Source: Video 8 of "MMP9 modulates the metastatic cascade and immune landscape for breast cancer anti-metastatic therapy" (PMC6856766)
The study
The authors use MMTV-PyMT mice, which develop mammary tumours, to study how lung metastases are established. They test SDS3, a monoclonal antibody against the activated forms of the matrix proteases MMP2 and MMP9.

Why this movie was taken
It is part of the description of where injected SDS3 goes in the body. It is intravital confocal microscopy of the primary tumour in an MMTV-PyMT; ACTB-ECFP mouse, 2 weeks after intravenous injection of VO-PyMT-GFP-Luc tumour cells. SDS3-HyLite 555 (red) was injected 24 h before imaging; near-infrared 10-kD dextran (white) and anti-Gr1 antibody (green; Gr1 marks neutrophils and monocytes) 5 h before. Blue is called tumour stroma in the caption; ECFP is driven by the β-actin promoter. The text also mentions a c-fms-EGFP myeloid reporter, so what green reports is not fully certain. Single panel, 113 frames; printed clock 0 to 1 h 55 min, so about 1 min per frame if evenly spaced. Scale bar 100 µm.

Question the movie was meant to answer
Where in the primary tumour are the SDS3, dextran and anti-Gr1 signals found over time, and do they overlap?

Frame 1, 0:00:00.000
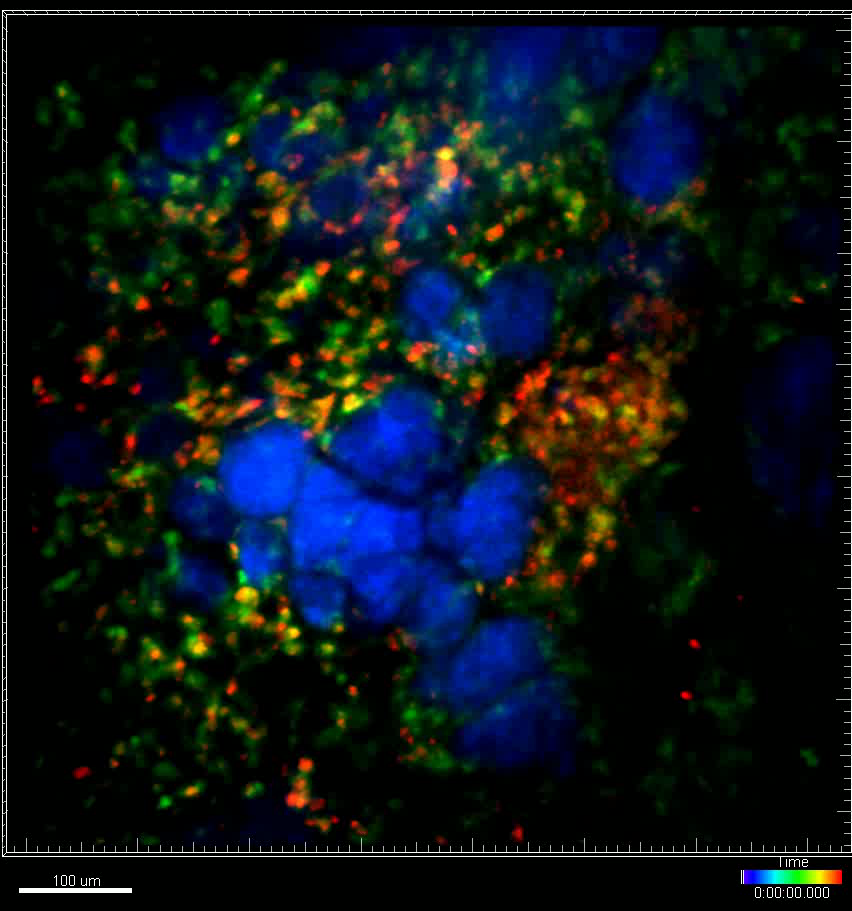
This is an established mammary tumour in a living mouse, where cancer cells share space with infiltrating myeloid cells, matrix and leaky vessels. Neutrophils, monocytes and macrophages can supply MMP9, and stromal cells much of the MMP2. Both are secreted as inactive proenzymes and cut matrix once activated. SDS3 recognises the activated forms, so its position 24 h after injection should report where active protease was reachable from the blood, although phagocytes may also have engulfed the antibody.

At the start, SDS3 is already inside the tumour, concentrated in spots up to roughly 10 µm across, about the size of a cell or smaller. These lie between and around the ECFP-bright bodies and mostly spare their interiors. Those bodies are tens of micrometres wide, too large for ordinary single cells, so they are probably cell clusters, despite the caption's "stroma" label. Many SDS3 spots coincide with the anti-Gr1 signal, or touch it, which suggests that myeloid cells carry the antibody; others carry only one label. A dense SDS3-rich patch over 100 µm wide beside the central cluster may be a myeloid aggregate. No vessels are outlined by dextran; the few pale areas can be explained by SDS3, anti-Gr1 and ECFP overlapping. The movie can now test whether the paired signals travel together, as they should if one cell holds both.

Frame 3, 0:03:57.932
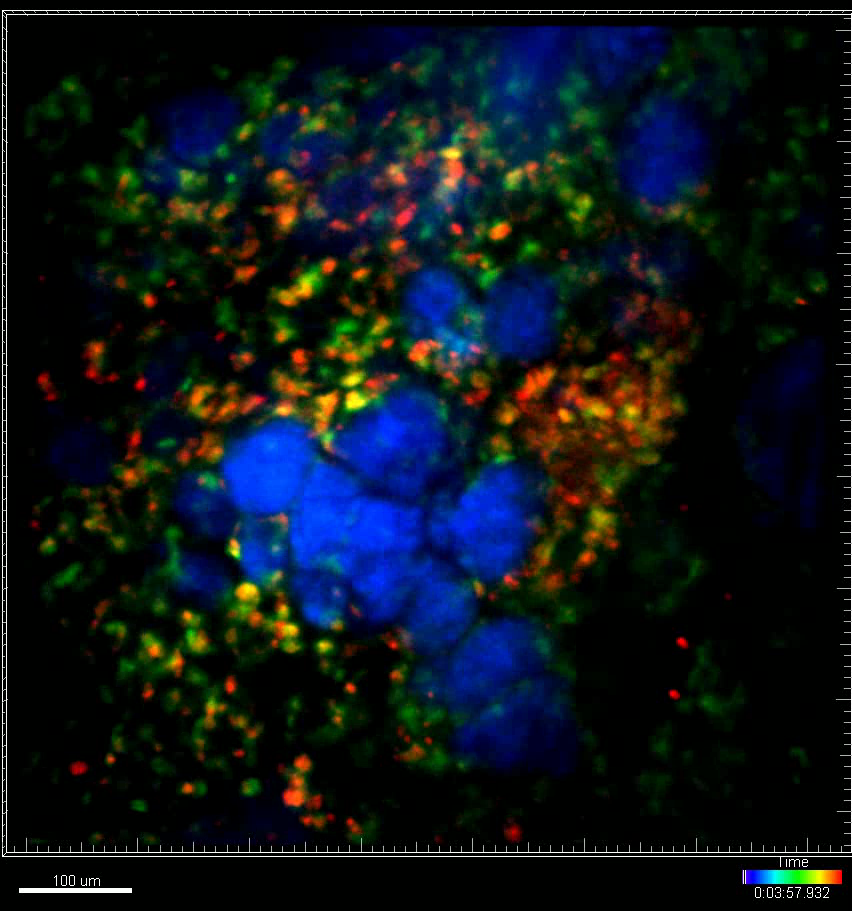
Most SDS3-bearing cells or deposits stay in place over these four minutes, so the antibody appears to be retained in the tissue rather than flowing through vessels. Clear double-labelled examples, including the angular one wedged above the central ECFP cluster and the elongated one farther from it, keep both SDS3 and anti-Gr1 and nearly the same neighbours. That supports one cell holding both labels, but matrix-bound antibody would also stay put, so the test is not yet decisive.

In other tumours, actively crawling neutrophils can cover tens of micrometres in this time. The lack of such obvious travel here probably means settled myeloid cells, perhaps macrophages that have engulfed the antibody, although neutrophils inside developed tumours can also become nearly sessile (PMC6603174). Two isolated SDS3-channel spots beyond the lower ECFP bodies shift about 10 µm together while the tissue hardly moves, so they are probably debris or a detector artefact, not cells. The SDS3/anti-Gr1 rim around one dim ECFP body fades as that body blurs, probably a focus shift rather than cells leaving. Still no vessel is outlined by dextran.

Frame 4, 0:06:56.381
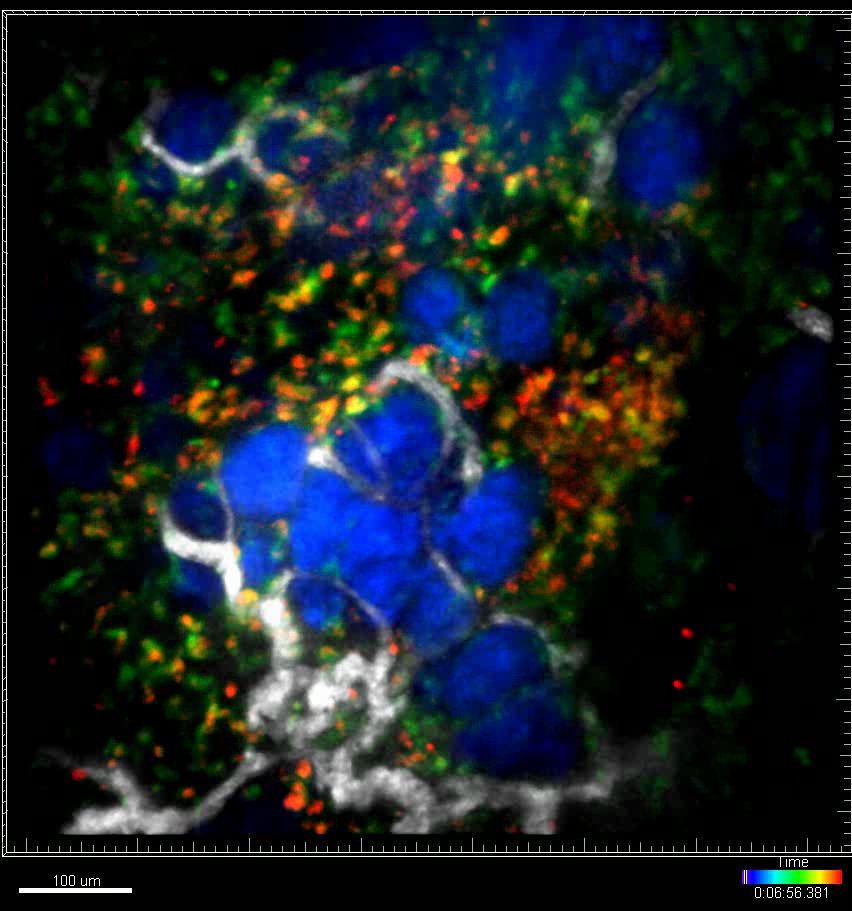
Dextran now fills the tumour's blood vessels, showing where plasma flows. Broad, winding vessels and a tangled knot, typical of disordered tumour vasculature, connect with finer capillaries wrapping the ECFP bodies. Nothing comparable was visible three minutes ago, and no frame records the time between. Because 10-kD dextran normally clears within an hour or so, a fresh injection during imaging probably explains this better than the dose listed at 5 h, though a channel switched on late would look similar.

Most SDS3 and anti-Gr1 spots keep their places outside these lumens, including the SDS3 cluster below the knot, so SDS3 is mainly held in tissue. A few spots overlap the vessels and could lie in or against their walls. The dense SDS3-rich patch shows no clear perfused vessel at this depth.

Capillaries run along the borders of the ECFP bodies and across the face of at least one, while ECFP fills the bodies fairly evenly. That suits tumour-cell nests fed from their margins better than fat cells, whose lipid droplet should leave a dark centre. Faint haze near the knot may be early leakage or out-of-focus vessel.

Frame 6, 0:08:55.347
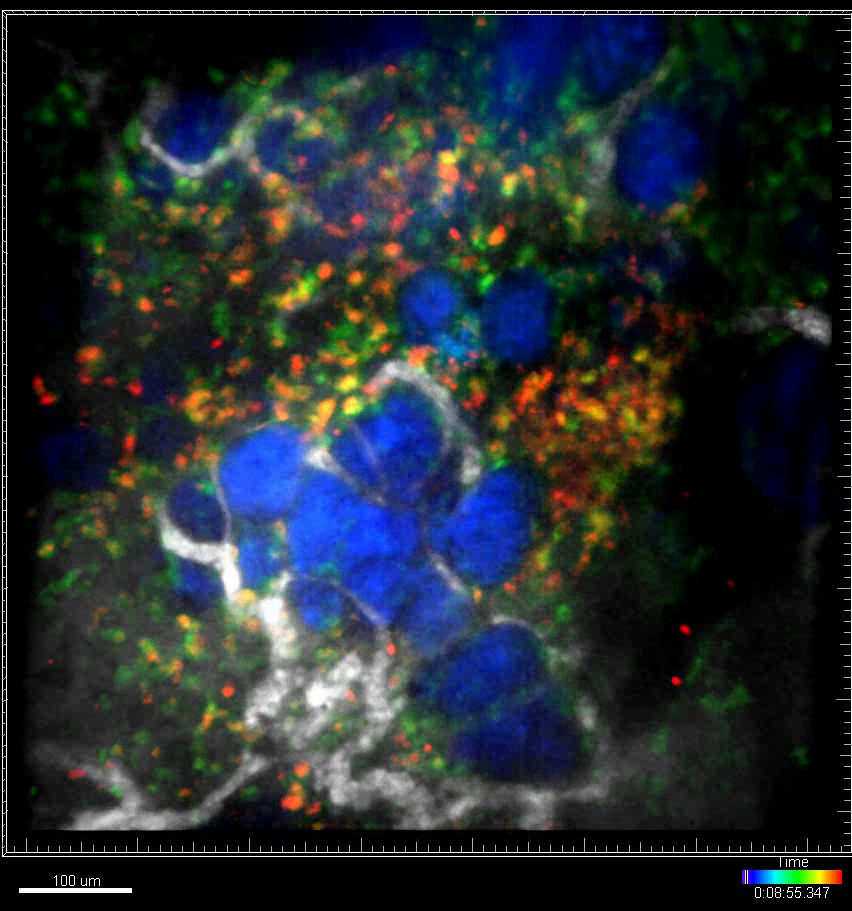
Dextran is now leaking out of the tumour vessels into the interstitium. A diffuse haze builds steadily over these two minutes, strongest around the vascular knot and in the surrounding lower tissue, and weaker farther away. Vessel contrast drops as the surroundings fill. A 10-kD dextran is only a few nanometres across and could diffuse roughly 100 µm through loose matrix in a minute, so the speed fits passive spread from permeable walls. The uneven haze argues against a simple gain change, though scattered light may add to it. Continued loading also favours the fresh injection I proposed over a late-switched channel.

The ECFP bodies stay largely dextran-free, as expected if intact membranes exclude it. Most SDS3 and anti-Gr1 spots hold their places as dextran spreads past them. The tracer therefore reaches many of these sites, but SDS3 is probably bound or engulfed there. Shared haze shows common access, not uptake into the same cells.

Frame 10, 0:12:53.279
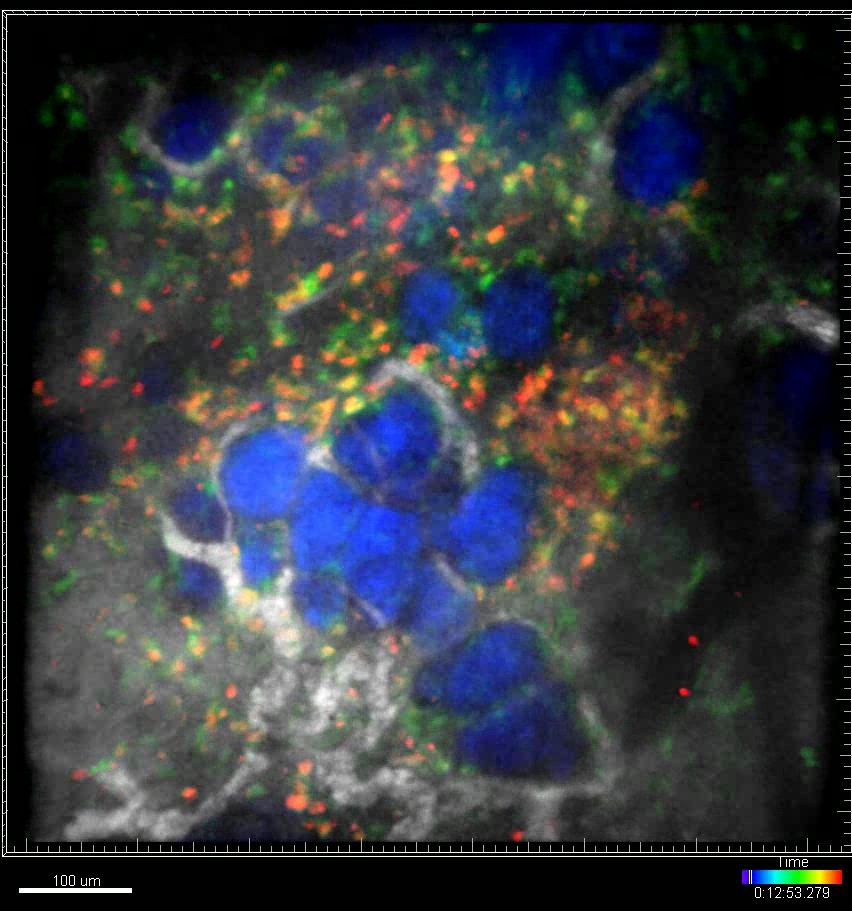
Dextran is passing from plasma into interstitium faster than it is being replaced. Over these four minutes the tissue haze roughly doubles and reaches farther into the left and lower tumour, while the knot and the bright trunk vessel above it dim slightly, by about 5%. This opposing change fits a small tracer leaving through permeable walls and clearing from blood after a bolus, which favours a fresh injection over a channel switched on late. Filling is uneven: the ECFP bodies and a dark zone beside the SDS3-rich patch stay dextran-poor, perhaps because of tightly packed cells or few nearby leaky vessels.

Most SDS3 and anti-Gr1 spots keep their neighbours as dextran surrounds them. Dextran remains diffuse, without clear cell-sized spots, so there is no sign yet that these cells are engulfing it. Anti-Gr1 looks weaker where haze is thick, so masking has to be allowed for when judging its overlap with the other labels.

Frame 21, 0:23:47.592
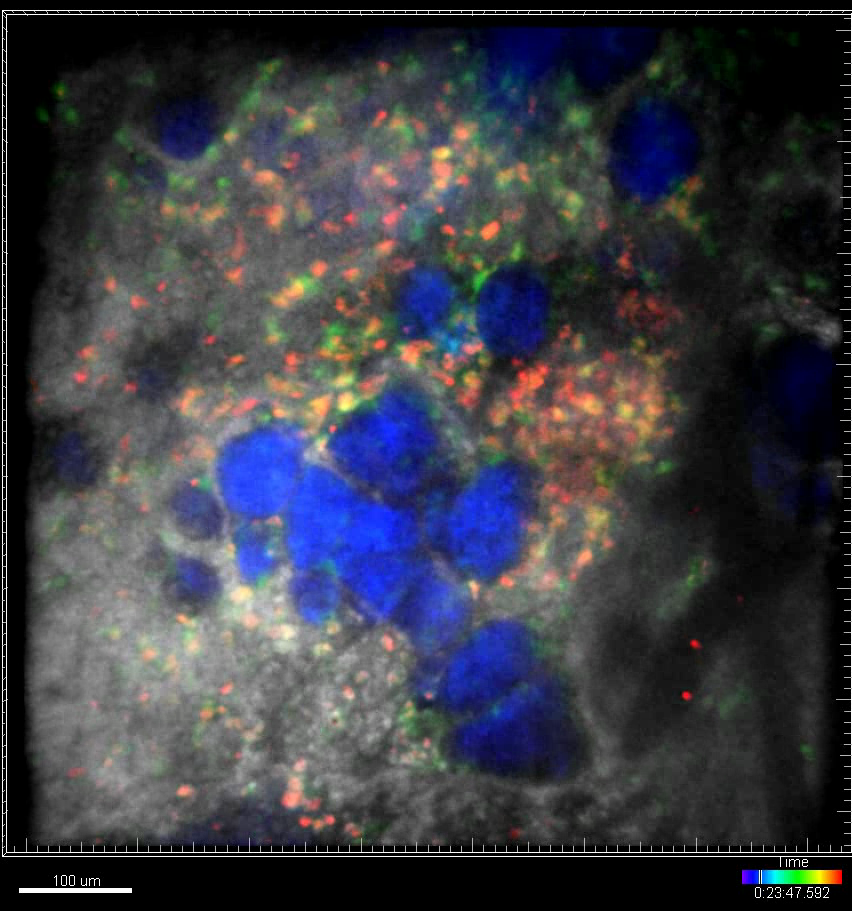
Dextran is approaching balance between plasma and interstitium. Over these eleven minutes the vessels lose signal steadily, while the haze peaks across the tumour at about 0:18 to 0:20 and then levels off; only the upper-left tissue is still filling slightly. By now the trunk vessel beside the central ECFP cluster is barely brighter than the tissue around it, whereas the knot and the lower vessels still stand about one and a half to two times above theirs. Plasma tracer has therefore probably fallen toward the tissue level, as expected when a small dextran leaks out and the kidneys clear it; vessel collapse is less likely, since the fading is widespread.

The knot region now has a fine, granular mesh. Dextran may be outlining packed cells that exclude it, or the first phagocytic vesicles may be filling, which only later retention would distinguish. Dim ECFP bodies stand out as dextran-free silhouettes, so their membranes still appear intact, and the zone beyond the SDS3-rich patch remains poorly filled.

SDS3 spots hold their places and turn paler where haze overlies them, which is not evidence of uptake. Anti-Gr1 looks weaker on the left, perhaps through bleaching or masking by dextran.

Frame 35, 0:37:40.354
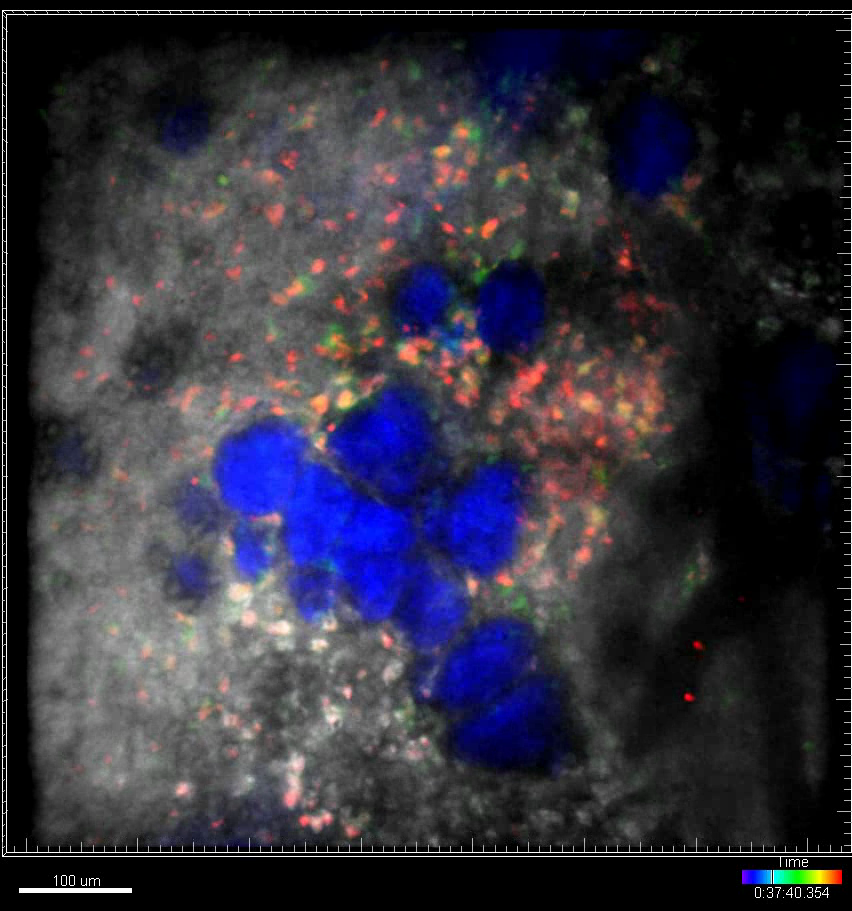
Some cells in the tumour tissue are probably now taking up and concentrating dextran. Around the former vascular knot, the fine mesh gradually gives way to discrete, roughly cell-sized dextran spots, which hold or gain signal as the diffuse haze between them thins. Similar spots appear in the tissue below the lower ECFP bodies. Free tracer washing out should not leave such spots, so this favours uptake over mere outlining of packed cells. Several spots hold both SDS3 and dextran, as expected if one phagocyte engulfs both; in other tumours, macrophages readily internalise dextran. Higher up, most SDS3 spots still lack clear dextran.

The vessel outlines around the ECFP bodies have mostly faded, consistent with plasma clearance.

Anti-Gr1 signal declines across the tissue, while many SDS3 spots stay put and shift from double- to mainly SDS3-labelled. Haze is already thinning, so masking by dextran alone does not account for the decline. Bleaching, focus drift or a detection change could each contribute, and cells leaving is unlikely because the decline is nearly uniform and in place; overlap with Gr1 is now underestimated.

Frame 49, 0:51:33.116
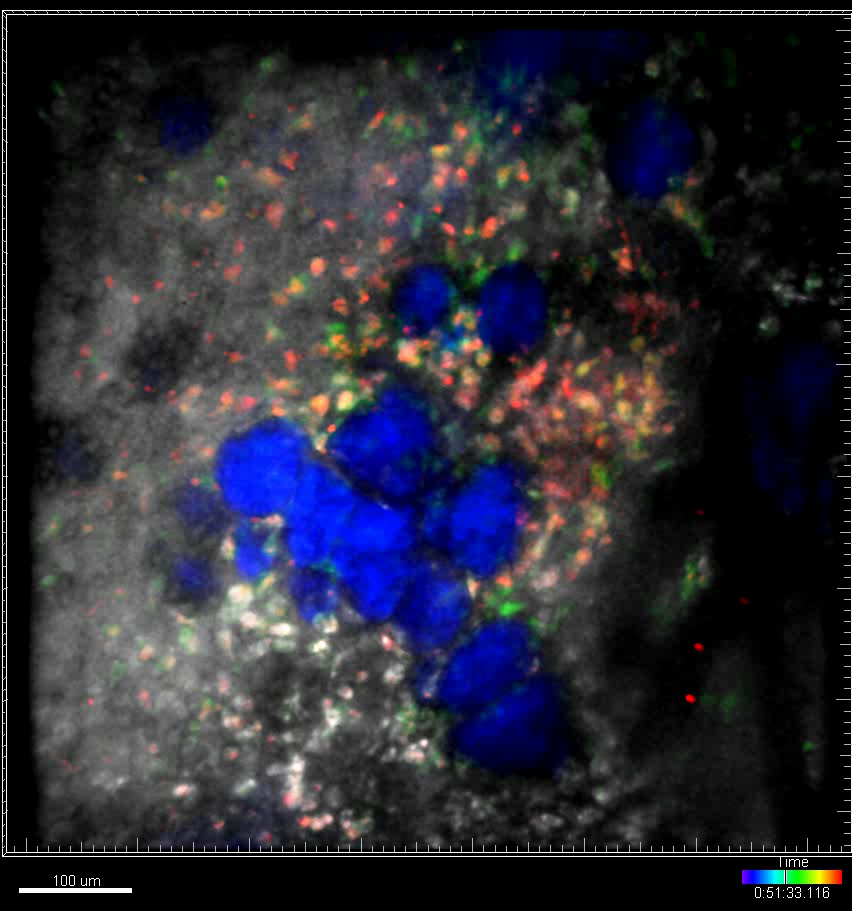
Cells around the former vascular knot are retaining dextran while the free tracer washes out. Over these fourteen minutes the haze gradually thins, most clearly in the upper and lower tumour, yet the cell-sized dextran spots below the central ECFP bodies stay put and stand out more sharply. That retention strengthens the case for engulfment, probably by resident macrophages, although dextran stuck to matrix or dead cells could also persist. Many of these spots also contain SDS3, and some anti-Gr1 too, so one phagocyte population may hold several labels. In the SDS3-rich patch, dextran spots are dimmer but also hold their signal as the haze around them falls; less tracer reached this tissue, since its haze peaked at little more than half that of the lower-left tumour.

Anti-Gr1 signal rises again across the tissue, including a fixed cluster between the right-hand and lower ECFP bodies. Bleached dye would not recover this way, so bleaching alone cannot explain the earlier dip. The rise occurs largely in place, without visible cell arrival; thinning haze, focus drift or a detection change could explain it, or fresh antibody binding.

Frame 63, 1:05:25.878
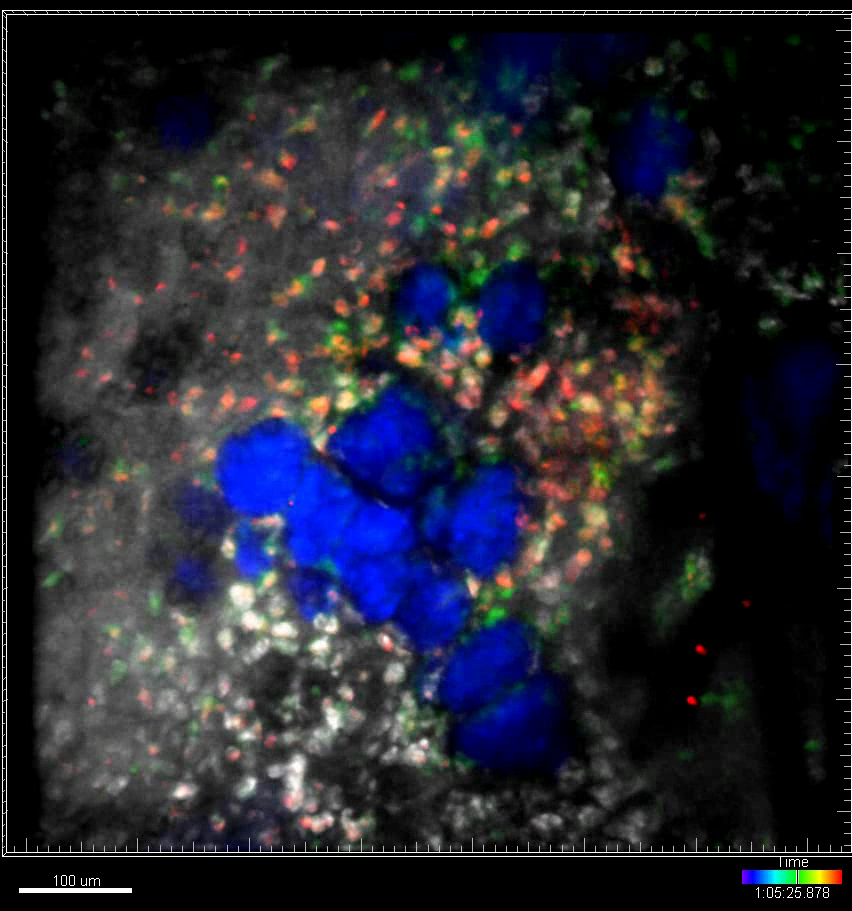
Dextran-retaining cells now stand out over a wider part of the tumour as free tracer keeps washing out. The haze thins gradually across the left and lower tissue, while the cell-sized dextran spots around the former knot hold their places and sharpen. Some are rings with darker centres, as expected if dextran fills vesicles around a nucleus. This favours engulfment over matrix sticking, though surface-bound tracer could look similar.

More pale spots are also resolved near the upper-right ECFP body and within the SDS3-rich patch, several overlapping SDS3. Their own signal hardly changes while the background falls, so clearing haze is probably unmasking dextran captured earlier rather than new uptake.

Anti-Gr1 rises modestly, mostly in place, notably around the upper ECFP bodies. In the last two or three minutes, small anti-Gr1 bodies start to change place near the dim ECFP bodies on the left and in the upper tumour, a first hint of crawling cells beside the settled ones. Triple-labelled spots fit phagocytes holding all three probes, but SDS3 overlap could then reflect engulfment as well as active protease.

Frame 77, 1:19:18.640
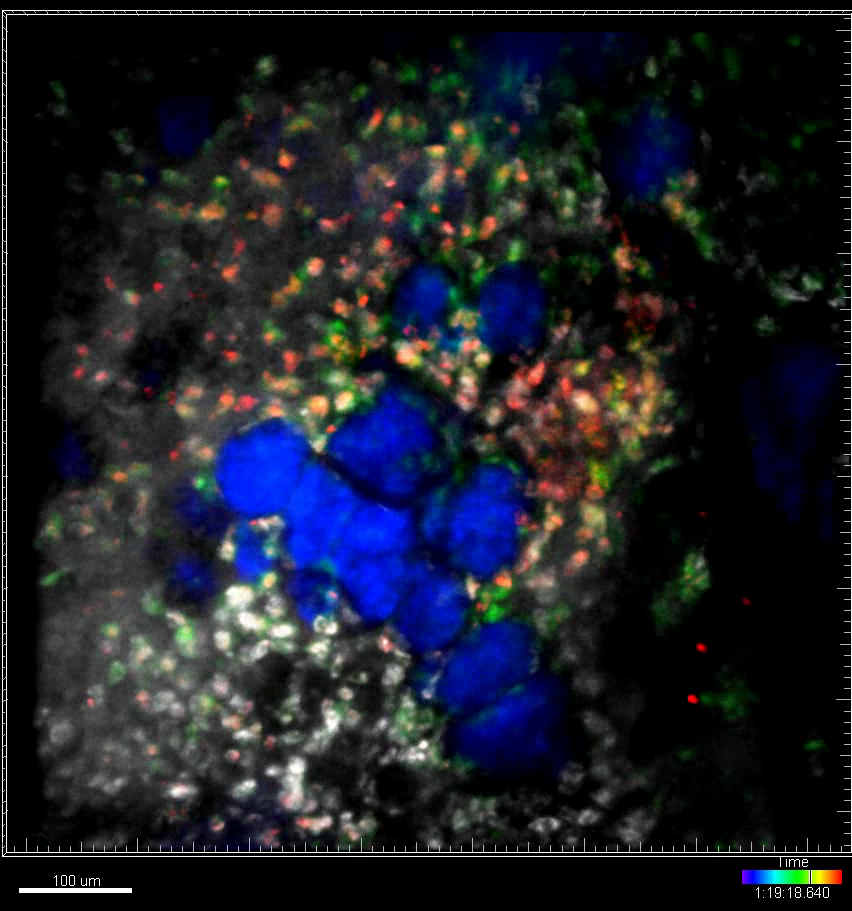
Small anti-Gr1 cells are crawling through the tumour between the settled, antibody-laden cells. About 10 µm long and often elongated, they change place every minute, at roughly 5 to 10 µm/min. One covers about 75 µm in ten minutes beside the left-hand ECFP bodies, and another passes between the two upper ECFP bodies. Most carry little SDS3 or dextran, and their tracks are not confined to the vessels that dextran outlined, so they are probably neutrophils or monocytes moving through tissue; in other tumours, freshly recruited neutrophils average 8.8 µm/min (PMC6603174). Thinner haze and stronger anti-Gr1 signal also make them easier to see, so they need not have just arrived.

Free dextran drains from the interstitium, most clearly across the upper-left tumour and more slowly lower down the left side, where exchange with blood or lymph is probably poorer. Part of the drop is a one-minute step near 1:07, too abrupt for drainage and probably focus or detection. The dextran spots around the former knot keep their places, as expected for tracer held in vesicles.

Several upper-left SDS3 spots stay pale as haze falls, which favours dextran in or on the same cells; others show no obvious dextran.

